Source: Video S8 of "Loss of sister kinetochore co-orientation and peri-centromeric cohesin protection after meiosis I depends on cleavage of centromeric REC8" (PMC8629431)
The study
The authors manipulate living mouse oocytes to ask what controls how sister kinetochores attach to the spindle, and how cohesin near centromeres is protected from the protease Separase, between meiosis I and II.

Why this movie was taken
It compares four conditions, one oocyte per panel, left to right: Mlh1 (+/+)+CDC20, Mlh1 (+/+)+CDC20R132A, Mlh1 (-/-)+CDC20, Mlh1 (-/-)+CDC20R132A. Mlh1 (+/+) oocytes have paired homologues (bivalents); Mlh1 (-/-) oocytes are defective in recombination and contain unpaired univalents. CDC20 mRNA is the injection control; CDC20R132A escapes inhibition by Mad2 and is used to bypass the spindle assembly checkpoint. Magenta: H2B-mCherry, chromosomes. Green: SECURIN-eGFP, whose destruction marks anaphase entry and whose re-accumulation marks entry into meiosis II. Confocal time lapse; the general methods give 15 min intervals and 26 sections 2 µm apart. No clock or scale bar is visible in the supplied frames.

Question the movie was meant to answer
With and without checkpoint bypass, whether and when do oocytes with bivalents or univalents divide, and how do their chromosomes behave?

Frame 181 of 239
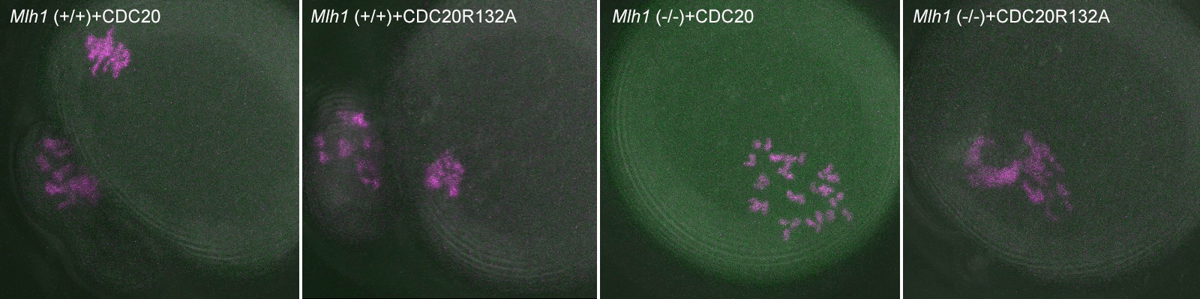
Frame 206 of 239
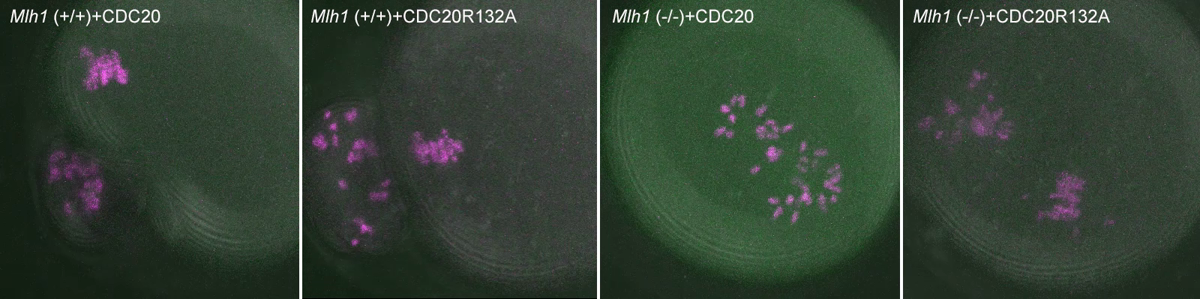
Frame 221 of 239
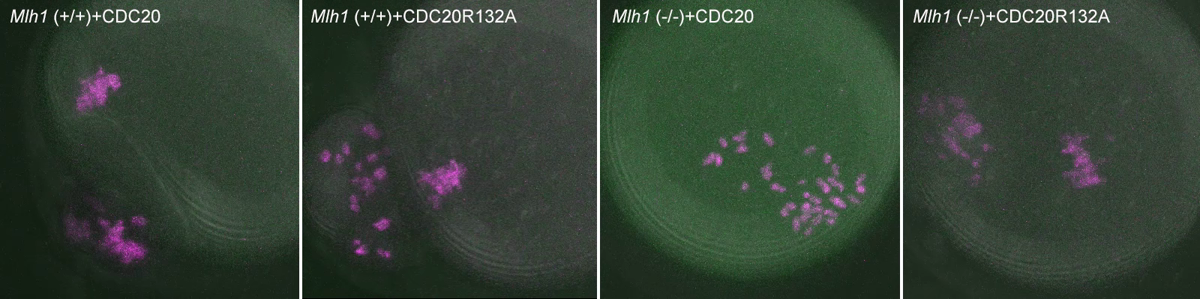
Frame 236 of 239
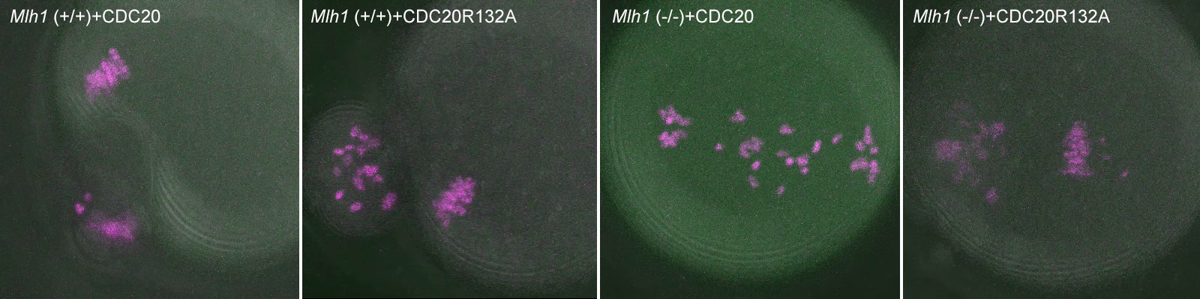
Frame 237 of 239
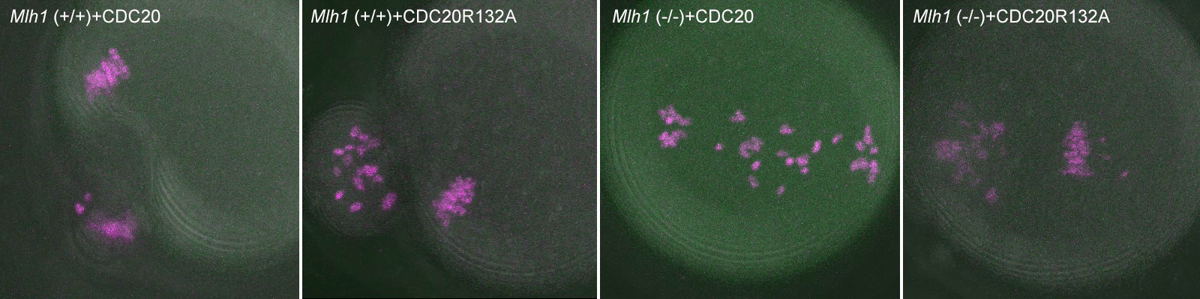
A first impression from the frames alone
Two sister chromosome sets, apparently in one cytoplasm, behave differently: one forms a plate and the other stays scattered. Seen: the sets nearly overlap at 176-183 and then separate. From 206 the egg set forms a narrow bar, while the outgoing set stays a loose, dimmer scatter to the end. No polar body stands outside the egg. Established: chromosomes sharing a meiosis II cytoplasm experience the same CDK1 and APC/C state. Inference: if cytokinesis failed, the difference must be local. The outgoing set may hold more single chromatids, which cannot biorient, or may lack a properly focused spindle. The same look would arise if the outgoing set sits in a polar body above or below the egg.

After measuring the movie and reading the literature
Scattered chromosomes probably lie in an overlapping polar body
In one mouse oocyte pushed through its first division, one chromosome set lines up while its sister set stays scattered; the scattered set probably sits in a polar body overlapping the egg in the image, and polar-body chromosomes are often scattered in control oocytes too.

When a mouse oocyte completes meiosis I, one chromosome set aligns on the egg's metaphase II spindle and the other leaves in the first polar body. The first reader saw, in one Mlh1-null oocyte forced through meiosis I by CDC20R132A, an aligned set and a scattered set apparently sharing cytoplasm, and asked whether a local difference must be responsible. The deciding test, a membrane marker or z-stack, cannot be run here.

The contrast is real in this one oocyte. Time points are held for five frames. At all eight measured time points from 203 to 238 the egg set is more compact and brighter than the outgoing set (images).

Shared cytoplasm is not supported. At 148-173 a bright rounded body carrying the outgoing set bulges at the rim, a polar body by its look. Later, inside the egg outline, a grey brightening surrounds the scattered set at 10 of 10 time points and not the egg set. This alone would mislead: empty places near the rim can be equally bright (maximum 7.6, patch 3.0-5.9). Comparing each place with itself after the set has moved at least 35 px away, it is brighter when occupied in 17 of 18 non-independent pairs, by 2.9 grey levels. I infer an overlying refractile body. No crisp outline is visible, and there is no good quantitative positive control.

The contrast also needs no special cause. In the Mlh1(+/+)+CDC20R132A oocyte, with its polar body plainly beside the egg, the polar-body set is scattered and the egg set compact at 8 of 8 time points. Similar pairs are seen by eye in two of three other movies. The rule is not absolute: the Mlh1(+/+)+CDC20 polar-body set is scattered until about 218-228, then draws into a bar-like clump at 233-238, and one polar body in Video S7 is clumped. Why such chromosomes scatter, and whether single chromatids add to it in the Mlh1-null oocyte (median 5.5 in this condition, Fig S6E), is untested.

The main rival is failed or reversed cytokinesis. An earlier study of this genotype and bypass reported 25% failure, and the sets nearly touch in projection at 176-183. I give an overlying polar body about 0.75, the rival about 0.2 and the truly novel version about 0.07.

The source paper shows what matches this oocyte in Fig S6C without comment; its text and Fig 7 do not address alignment in polar bodies. Verdict: real difference in one oocyte, probably ordinary; the 'one cytoplasm' impression is probably an effect of projection.

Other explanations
1. Cytokinesis failed or the polar body was resorbed, so the sets share a cytoplasm: about 0.2. For: closeness at 176-183, smooth rim later, and 25% cytokinesis failure in Mlh1(-/-) oocytes given Cdc20R132A in PMC3898714. Against: rim body at 148-173, patch that moves with the set (17 of 18 pairs). A retained clear region after resorption could mimic the patch, so this is not excluded.
2. More single chromatids in the outgoing set (contributor, not exclusive, about 0.1). For: median 5.5 single chromatids in this condition (Fig S6E). Against: not needed, since the Mlh1(+/+)+CDC20R132A polar-body set, condition median 0, also scatters. Not countable here.
3. Poor or absent spindle in the outgoing set: compatible with either compartment; untested, no tubulin.
4. Viewing angle (<0.05): no bar at any of the 8 time points 203-238 while the set changes position and shape.
5. Frame repetition or noise: excluded as a cause of the plate/scatter contrast; it holds over 8 time points in the same frames.

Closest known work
PMC3898714 (opened, passages): nearest. Same genotype and bypass; univalents segregate randomly, most oocytes divide, dyads biorient on metaphase II spindles, cytokinesis fails in 25%. The passages read do not compare alignment of polar-body and egg sets.
PMC8629431 (source, opened): same oocyte, no comment on the contrast.
PMC3179692 and PMC7253481 (search results only, not opened): background on polar body extrusion and metaphase II cytoplasm.
What is left as new: nothing established; only an undescribed view of one oocyte. The searches were of titles and abstracts, so absence from print is not shown.

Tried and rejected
Securin (green minus grey) as a compartment marker: no boundary visible. R minus B: uninformative. Fixed far reference: weak, -0.7 to +2.7. Local annulus alone: rejected as proof because empty rim spots reach 7.6; replaced by the position-matched comparison. Annulus on control polar bodies beside the egg: noisy or undefined, as the annulus crosses the rim, so there is no quantitative positive control for an overlying polar body; the only positive case is the visible body at 148/153. Chromatid counts per set: not attempted, chromosomes merge in projection.

